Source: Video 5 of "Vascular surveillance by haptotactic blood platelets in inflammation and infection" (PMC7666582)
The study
The authors film single platelets in blood vessels of living, anaesthetised mice and on coated coverslips, and test what the Arp2/3 complex, which builds branched actin networks, does in platelet shape and movement. Arpc2-/- means PF4-Cre; Arpc2fl/fl mice, which lack Arp2/3 in platelets; Arpc2+/+ are Cre-negative controls.

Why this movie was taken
It is the in vivo test of Arpc2-/- platelets. The text cites it for two experiments: transfused Arpc2+/+ and Arpc2-/- platelets in LPS-inflamed cremaster muscle vessels (spinning-disk, about 17-23 s per frame; platelets labelled with DyLight 488 or 649, colours swapped between experiments, leukocytes with CD45-PE), and thrombi after vessel injury. The last clip appears to be a ferric chloride mesenteric thrombus (confocal, 990 ms per frame by the methods), with green probably the platelet label; its genotype is not visible in the frame supplied. An arrow marks flow, white lines are probably platelet tracks, the clock is probably min:s, and the scale bar is 5 µm. The layout of the earlier clips is not known.

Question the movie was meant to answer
How do platelets with and without Arpc2 behave in inflamed vessels and in thrombi?

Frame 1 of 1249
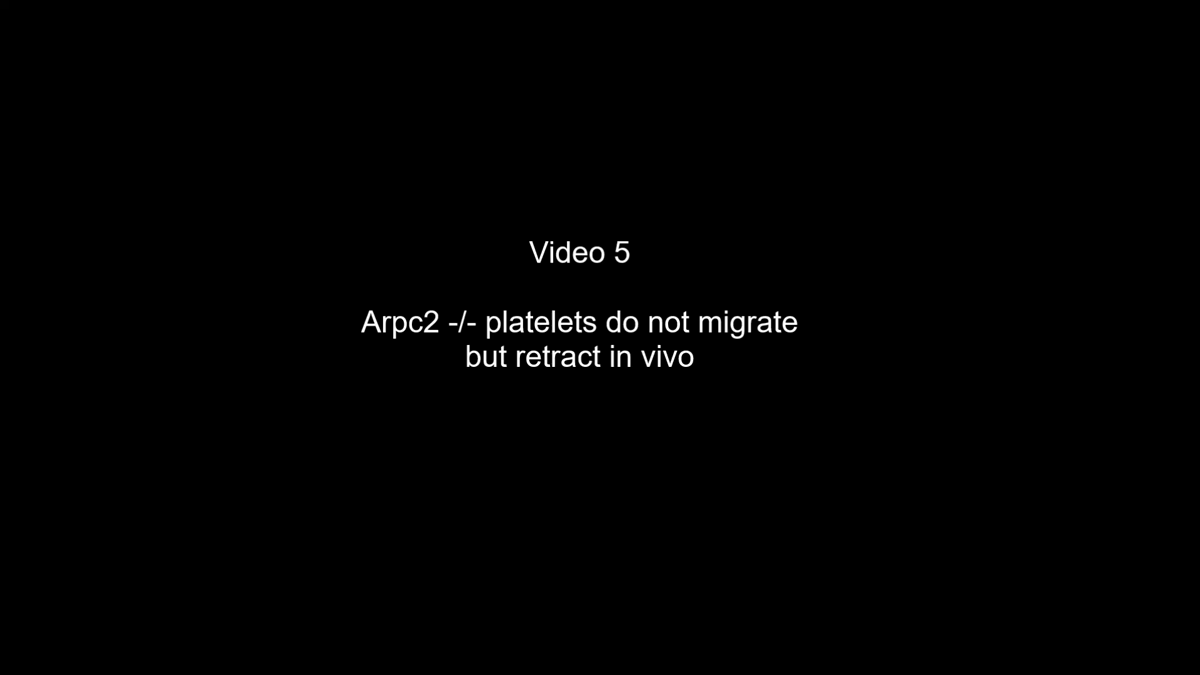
The system is the mouse platelet, a small anucleate cell that patrols the blood and adheres where the vessel wall is inflamed or torn. In inflamed venules, single platelets probably hold on through GPIb and the integrin GPIIb/IIIa, bound to von Willebrand factor and fibrin(ogen) on endothelium or beside adherent leukocytes. Earlier work showed that such platelets can polarise and crawl. The Arp2/3 complex, which needs its Arpc2 subunit, nucleates actin branches that push out a flat lamellipodium, while myosin IIa pulls on actin bundles and, through integrins, on the substrate. In a thrombus the same contractile machinery draws platelets together and compacts the plug.

Deleting Arpc2 in the megakaryocyte lineage should remove branched-actin protrusion while sparing myosin, so the experiment can separate two behaviours: crawling along an LPS-inflamed wall, and pulling inward within a clot. Sharing a vessel exposes transfused mutant and control platelets to the same flow and inflammation.

No cells are visible yet; this frame is a title card stating the authors' conclusion that Arpc2-/- platelets "do not migrate but retract in vivo". That is a claim to test: platelets lacking Arpc2 should stay put or move only passively with flow, yet still contract in thrombi.

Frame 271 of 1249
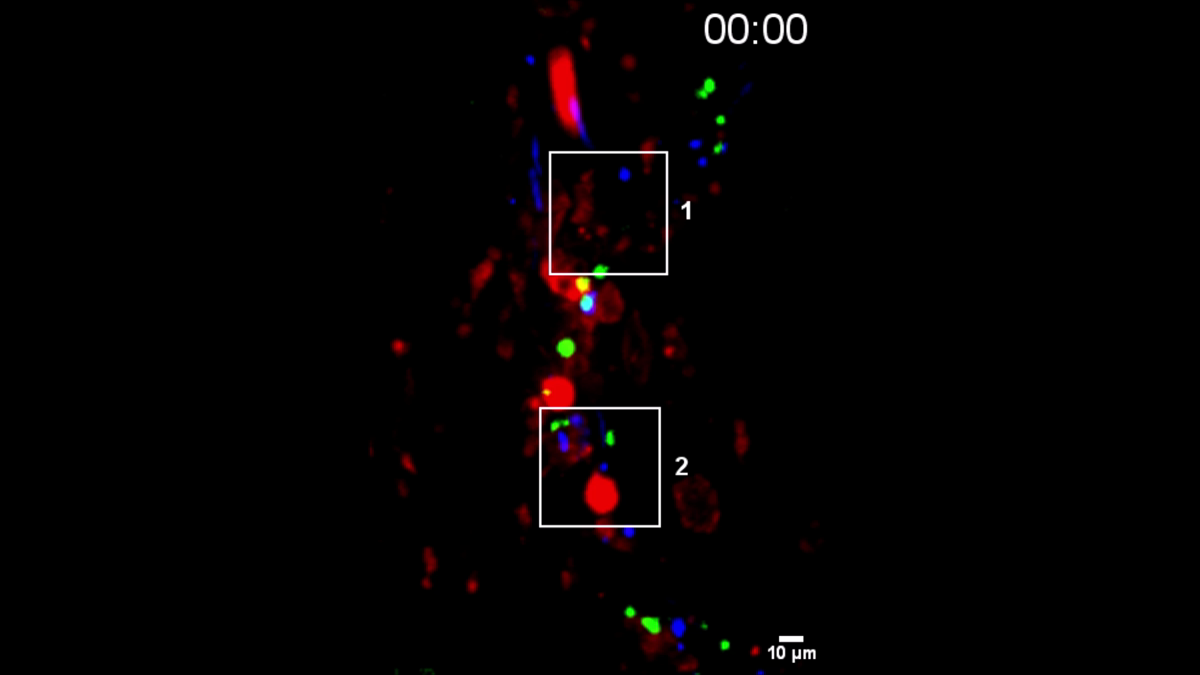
Platelets of both genotypes are present among leukocytes in the inflamed cremaster vessel, the first sign that losing Arp2/3 does not keep them out of this site. That fits capture depending on surface receptors such as GPIb and integrins rather than on branched actin. At clock zero, control and Arpc2-/- platelets lie singly or in small groups, several touching or overlapping CD45-positive cells. One spot carries both platelet labels, probably a mutant and a control platelet together or one above the other. CD45-bright leukocytes are probably adherent or rolling on activated endothelium, where they could offer platelets extra binding sites.

Some mutant platelets and one leukocyte appear as long streaks, more likely from movement during exposure than from cell spreading. A single time point cannot separate firm adhesion from passage, or crawling from drift; the two boxed regions presumably test this. The legend card says Arpc3, but its heading says Arpc2, so this is probably a labelling slip.

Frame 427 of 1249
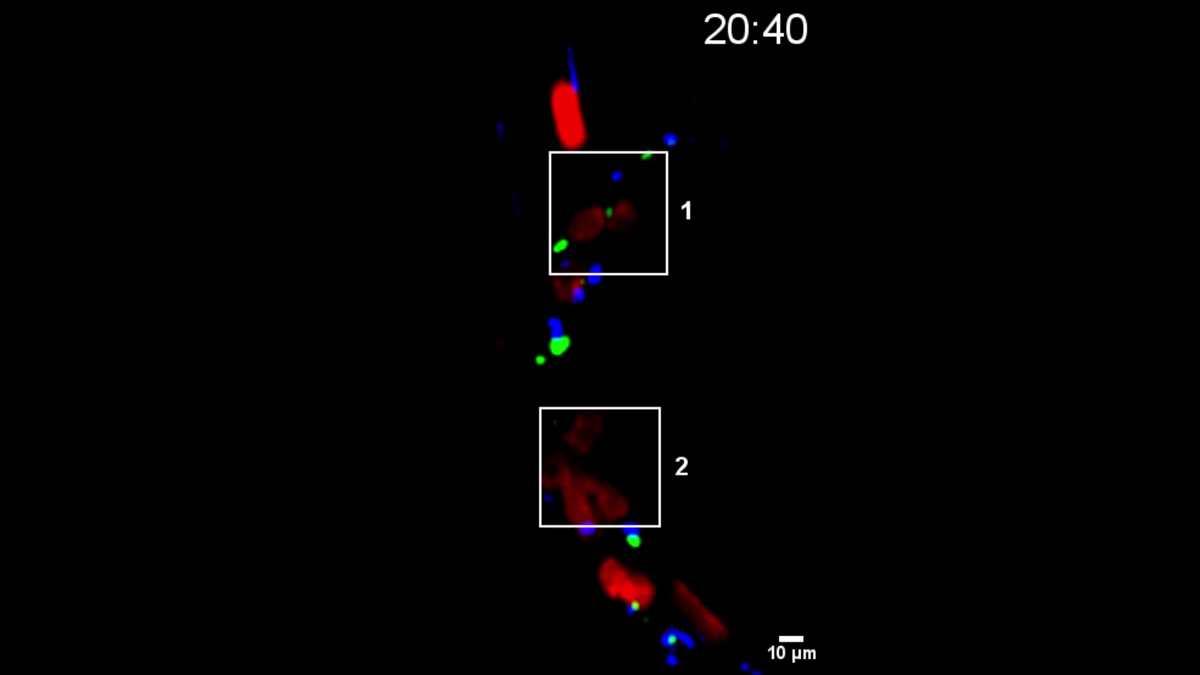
Over about 20 minutes the inflamed vessel keeps exchanging its platelets and leukocytes, so adhesion here is largely transient for both genotypes, with a few exceptions. Three control platelets overlap one CD45-bright leukocyte near minute 14; three minutes later that region is almost free of platelets, which suggests release or passage. Slow leukocytes, including a bright group at minutes 14-16, move away from the branch point near region 1, so flow probably runs that way too.

One small mutant platelet beside the lower leukocyte keeps its site for at least 14 minutes and is still faintly there near 16:40. It dims with the CD45-positive cells around the vessel, so bleaching probably hides it rather than detachment.

In region 1 a control platelet holds from about 2:20 to 7:00, is shifted roughly 10 µm down the vessel by 8:00 as a bright leukocyte passes, and then, if it is one cell, regains most of that distance by 18:00, against the direction of the leukocytes. That is what crawling on integrin bonds with Arp2/3-driven protrusion could look like, although successive platelets using the same sites would look similar. A mutant platelet close by does not travel.

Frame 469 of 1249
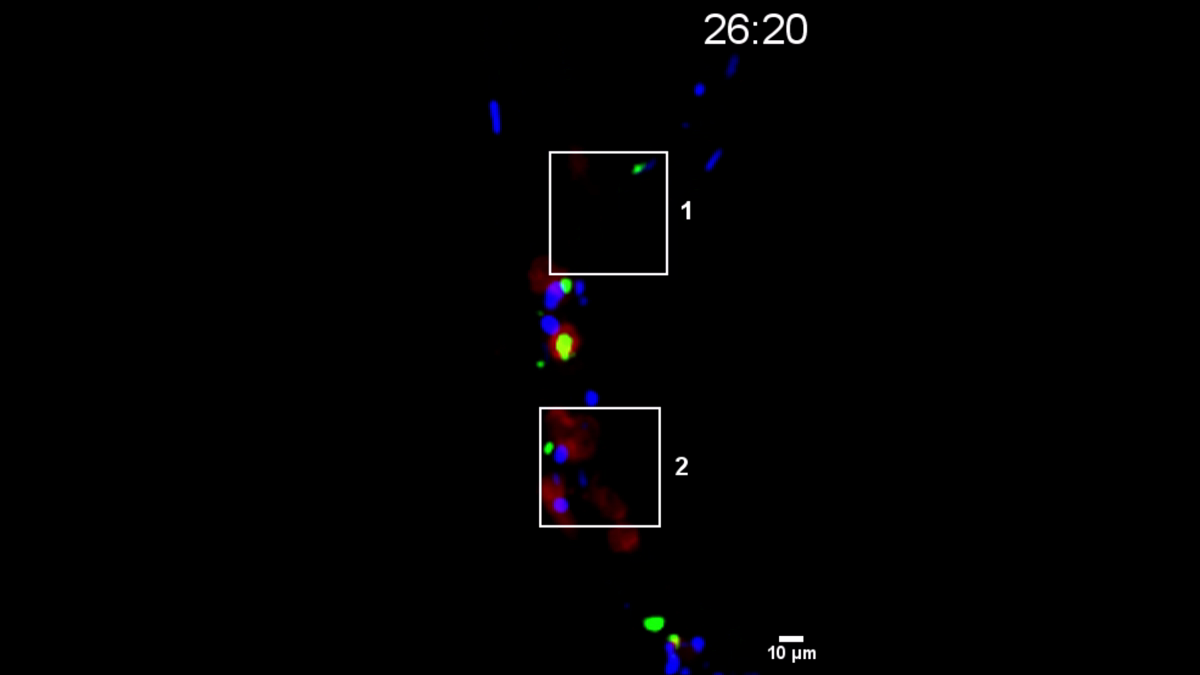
Platelet capture is splitting into two modes: most platelets of both genotypes pass or let go quickly, while a few hold for minutes. Between the boxed regions, a small control platelet stays within roughly 3 µm of its site at almost every sampled time, and control label has marked that site since about minute 12. An Arpc2-/- platelet beside a dim leukocyte just below region 1 seems to hold for much of this stretch, if the recurring spot is one cell. Firm holding therefore probably needs integrin bonds more than Arp2/3. Arp2/3 alone does not make a platelet travel either, since this control platelet stays put.

In region 1, control label recurs at the regained site until about minute 22 without further travel and is then lost. Three control platelets line up with a mutant platelet at 25:40, and all are gone 40 s later. That is too abrupt for crawling and suggests detachment under flow. The leukocytes there also leave, whereas those in region 2 stay and change shape, with mutant platelets overlapping them at the end. These adherent leukocytes may act as docking sites.

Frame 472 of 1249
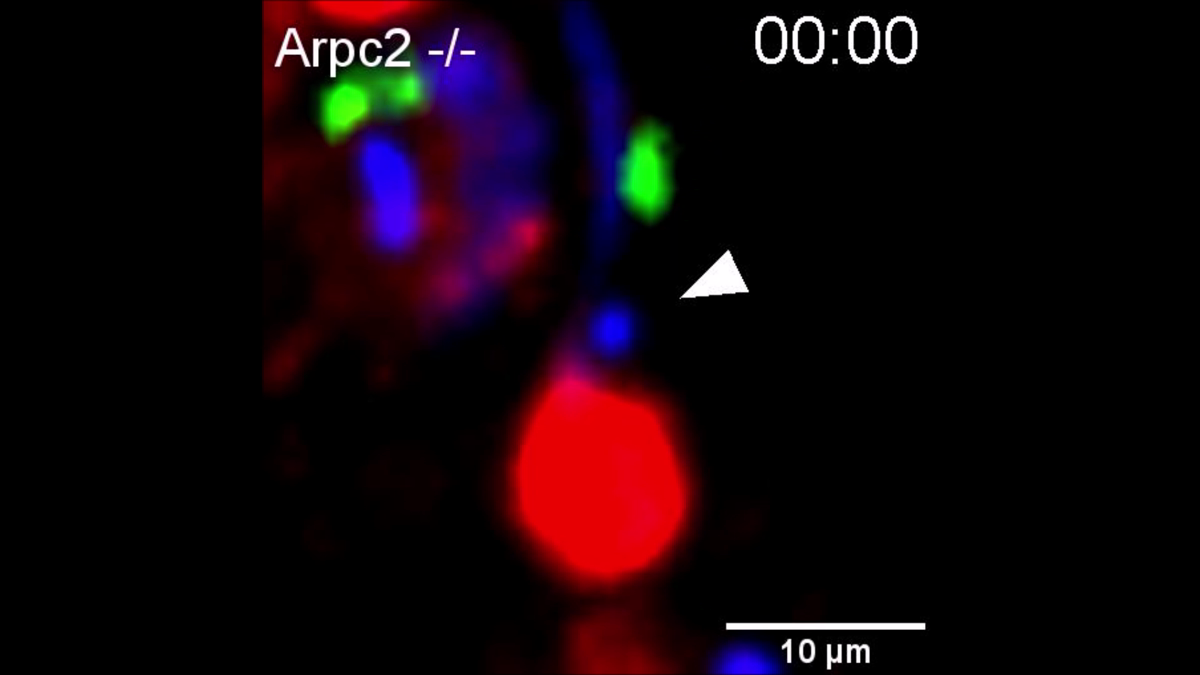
The movie now singles out one Arpc2-/- platelet to test whether a cell without branched actin can move itself. This is region 2 of the same vessel, enlarged and taken back to clock zero, so the platelet is the small mutant one already seen holding beside the lower leukocyte. The close-up scale bar makes distances about 1.5 times smaller than the overview bar. The platelet is round, compact and about 2-3 µm across, with no visible lamellipodium. That fits the loss of Arp2/3, though a resting control platelet would look much the same at this resolution.

The platelet lies just off the narrowed end of a CD45-bright leukocyte roughly 8-10 µm long. This end could be a uropod, where neutrophils gather PSGL-1 (PMC2671458), the ligand through which they bind P-selectin on activated platelets (PMC5116072), but contact is not proven here. If the two are bound, leukocyte movement could carry the platelet and mimic migration.

Nearby, a faint mutant-label streak over 10 µm long is probably a platelet moving during exposure or a flow-drawn tether, and a control platelet lies beside it. Nothing has moved yet.

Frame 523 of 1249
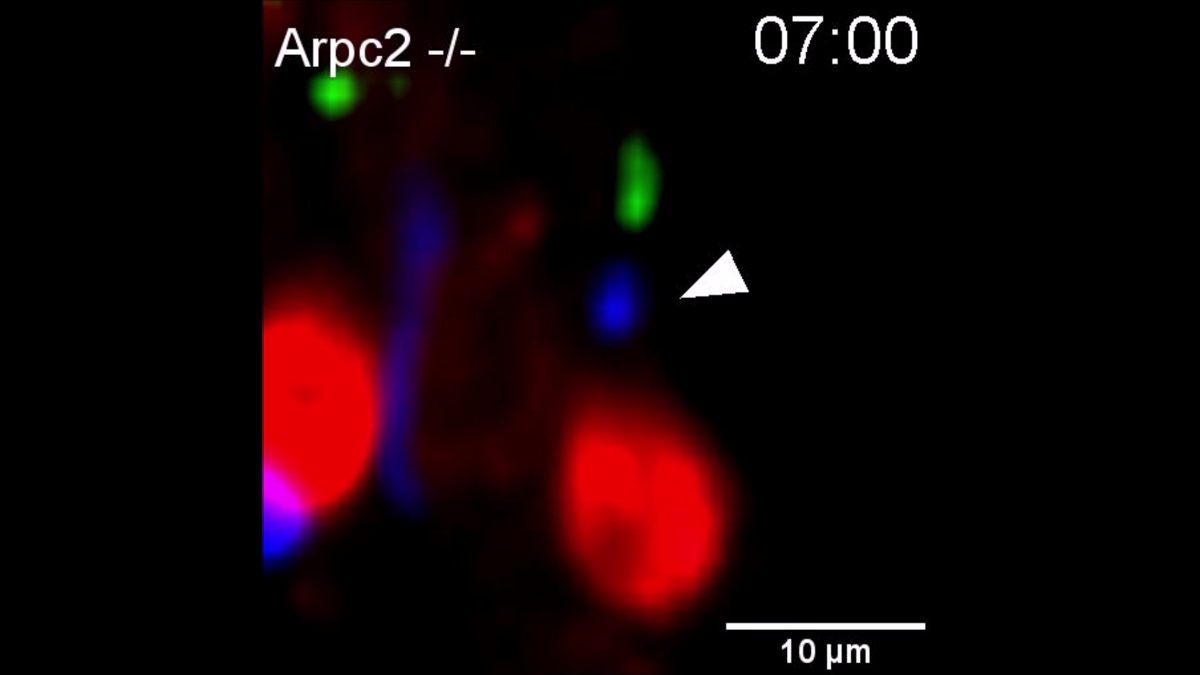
The marked Arpc2-/- platelet holds firmly but does not travel. Over seven minutes it shifts back and forth within about 2.5 µm, ending only about 1 µm from where it began, so adhesion evidently does not need branched actin. The platelet stays small, rounded to slightly oval, with no resolved lamellipodium. Its wobble could reflect flow tugging on its bonds, tissue motion or weak contraction.

The CD45-positive leukocyte loses its narrowed end and shifts about 2 µm away, widening the gap. That weakens the uropod idea: the platelet is probably anchored to the vessel wall or its deposited ligands, perhaps through integrins.

The neighbouring control platelet also stays within about 1-2 µm, so immobility here cannot yet be assigned to Arpc2 loss. Other control platelets come and go, one briefly appearing beside the marked cell. The long mutant-label streaks keep changing place, favouring passing platelets over the tether I suggested. A second leukocyte, probably crawling, ends with mutant-platelet label overlapping its edge.

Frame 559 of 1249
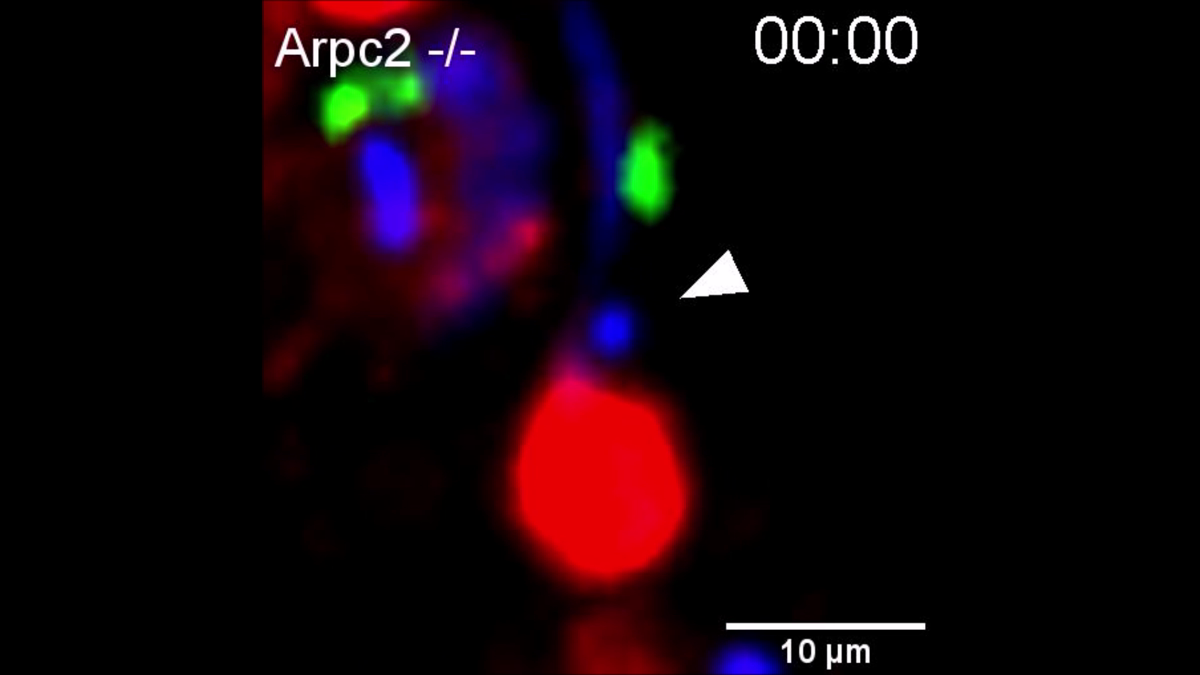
The marked Arpc2-/- platelet holds its site for the full 11 minutes without migrating. It stays compact and rounded within about 2 µm, with no progressive path, while other mutant platelets nearby come and go. The clock then returns to 00:00 with the same cells in their starting arrangement, so this is a replay, not new biology. Start to finish, the platelet shifts only about 1 µm.

Between 9:20 and 10:00 it moves about 2 µm along the same axis and in the same direction as the control platelet farther up the vessel, so tissue motion probably explains much of the wobble I earlier linked to flow or contraction. Steady anchorage without branched actin fits integrin bonds, though these are not visible.

The adjacent control platelet also stays put while fading, probably by bleaching or loss of focus, so Arpc2 loss still cannot be named as the cause of immobility. The second leukocyte I called crawling is gone by 8:20 and may have been rolling or detaching.

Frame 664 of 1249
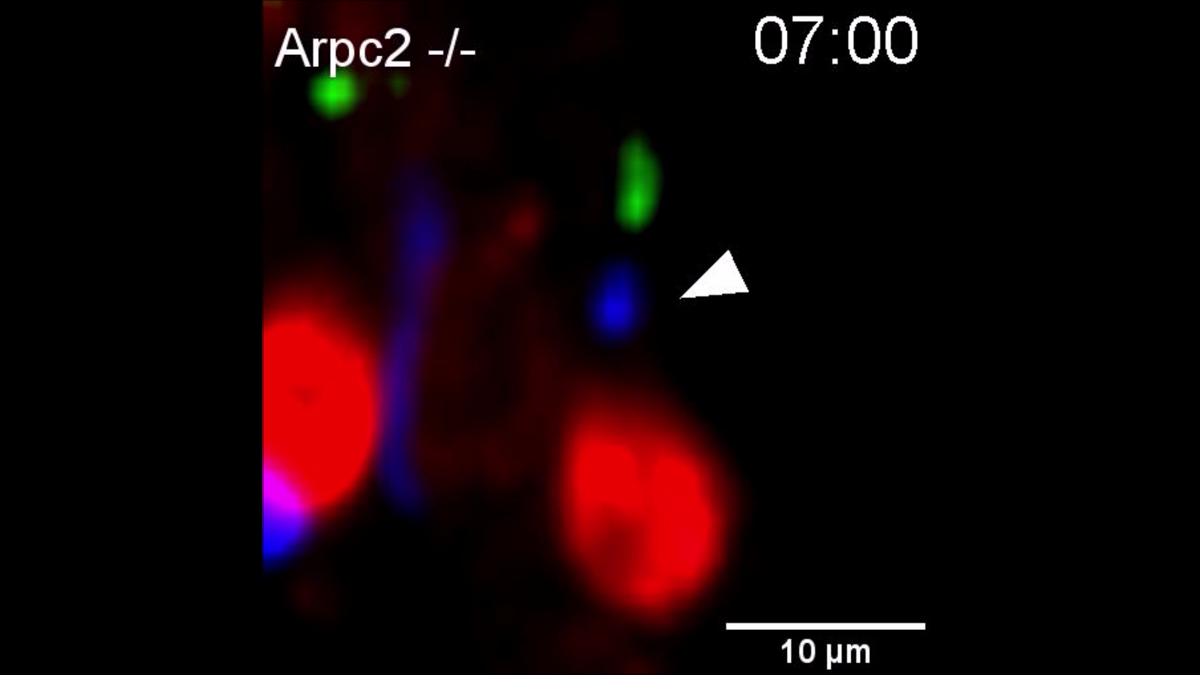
This stretch replays the first seven minutes of the same cells, so the marked Arpc2-/- platelet's steady hold is not independent evidence. It stays compact and ends about 1 µm from its start. Its displacements near 2:20 and 5:40 are shared by a small control platelet farther up the vessel, supporting tissue motion more than self-propulsion. The adjacent control platelet dims by 3:20 but is brighter again at 7:00, so focus changes explain that better than bleaching alone.

A larger control platelet near the marked cell at 2:20 may be the one about 4 µm away at 3:20. That would fit displacement or crawling, but it could equally be two passing cells.

The second leukocyte barely advances until 4:40. If it is the same cell, it then covers about 15 µm between 5:40 and 7:00, roughly 12 µm/min. That favours fast crawling or intermittent attachment over the continuous rolling I suggested; selectin-mediated rolling is usually far faster.

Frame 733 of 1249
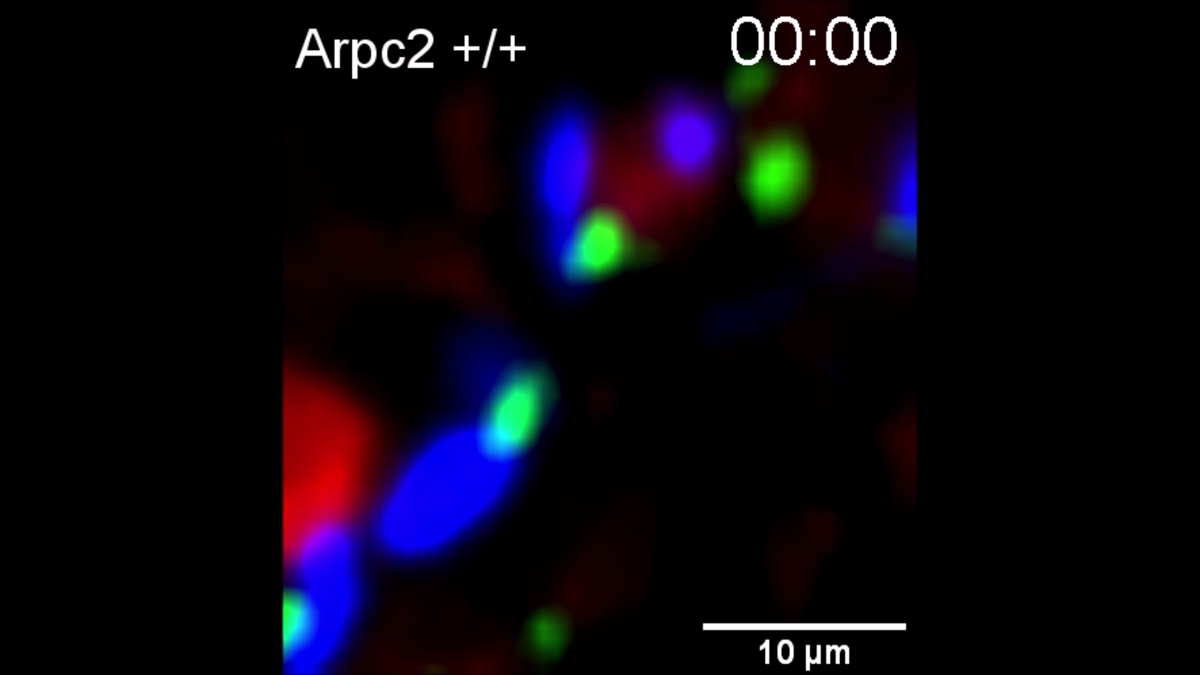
The Arpc2-/- platelet keeps its anchorage, and its wobble is now best explained as tissue motion: between 7:00 and 10:40 it swings about 3 µm, yet its distance to the small control platelet farther up the vessel changes by only about 0.5 µm. Still, these minutes belong to the replay. The second leukocyte advances about 8 µm by 7:40, matching the earlier pace, and is gone by 8:00 through onward movement or detachment.

The movie then turns to a site labelled Arpc2+/+, which is region 1 of the same vessel from about overview minute 7:40. The matched test is therefore close: while this clip begins, the marked mutant is still holding its place in region 2. The control platelet is probably the one just shifted down the vessel as a leukocyte passed. Slightly elongated, it overlaps a mutant-label body about 8-9 µm long, too large for one rounded platelet and perhaps a small group or motion blur. No lamellipodium is resolved. Active migration would need progressive travel relative to neighbouring anchored cells, which one time point cannot show.

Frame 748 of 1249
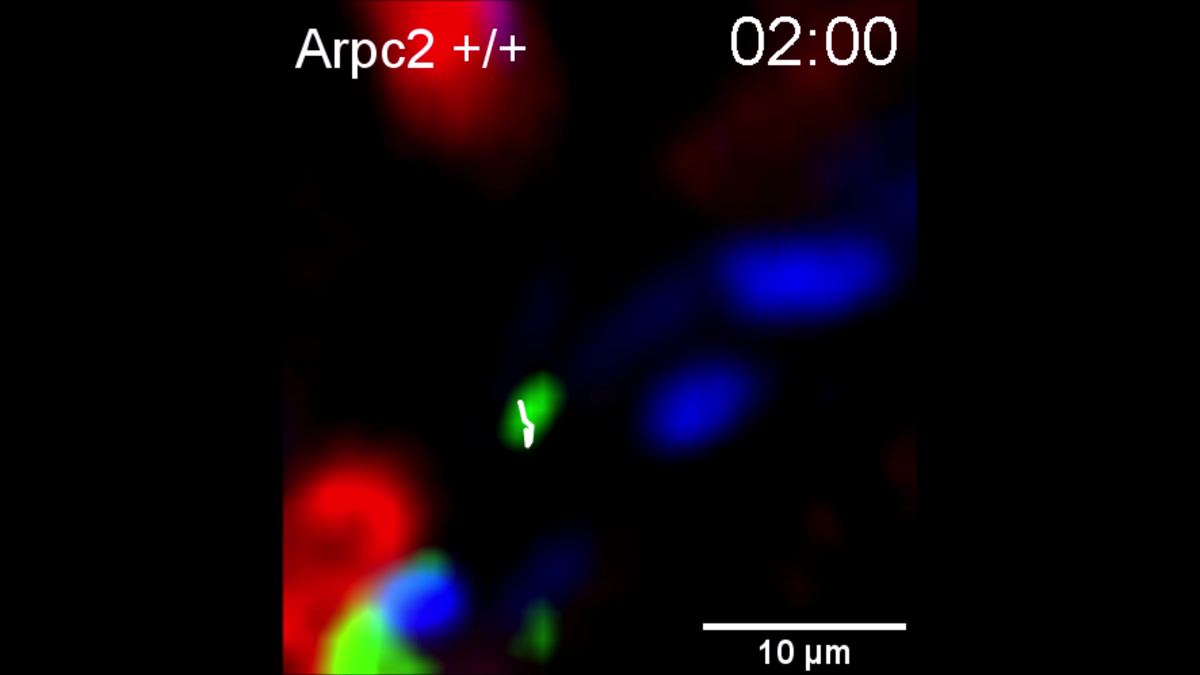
The marked Arpc2+/+ platelet grips the inflamed vessel but has not yet migrated: it shifts about 2 µm by 0:40, reverses, and by 2:00 lies within about 1 µm of its start. The dim control platelet nearby makes a smaller excursion the same way, so tissue motion probably explains part of this, with flow tugging or contraction possible for the rest. A faint extension at one end at 1:20 is gone by 2:00. It could be a brief protrusion or tether, or a passing platelet, and no lamellipodium is resolved.

The long mutant-label body that overlapped this platelet is gone within 20 s while the platelet stays, so it was probably passing rather than the bound group I suggested. Control platelets farther up the vessel also leave. The neighbouring CD45-bright leukocyte remains, changes shape and advances slightly, with platelet label along its edge by 1:20 and both labels there at 2:00. That suggests a docking site. Control and mutant platelets still behave alike over two minutes.

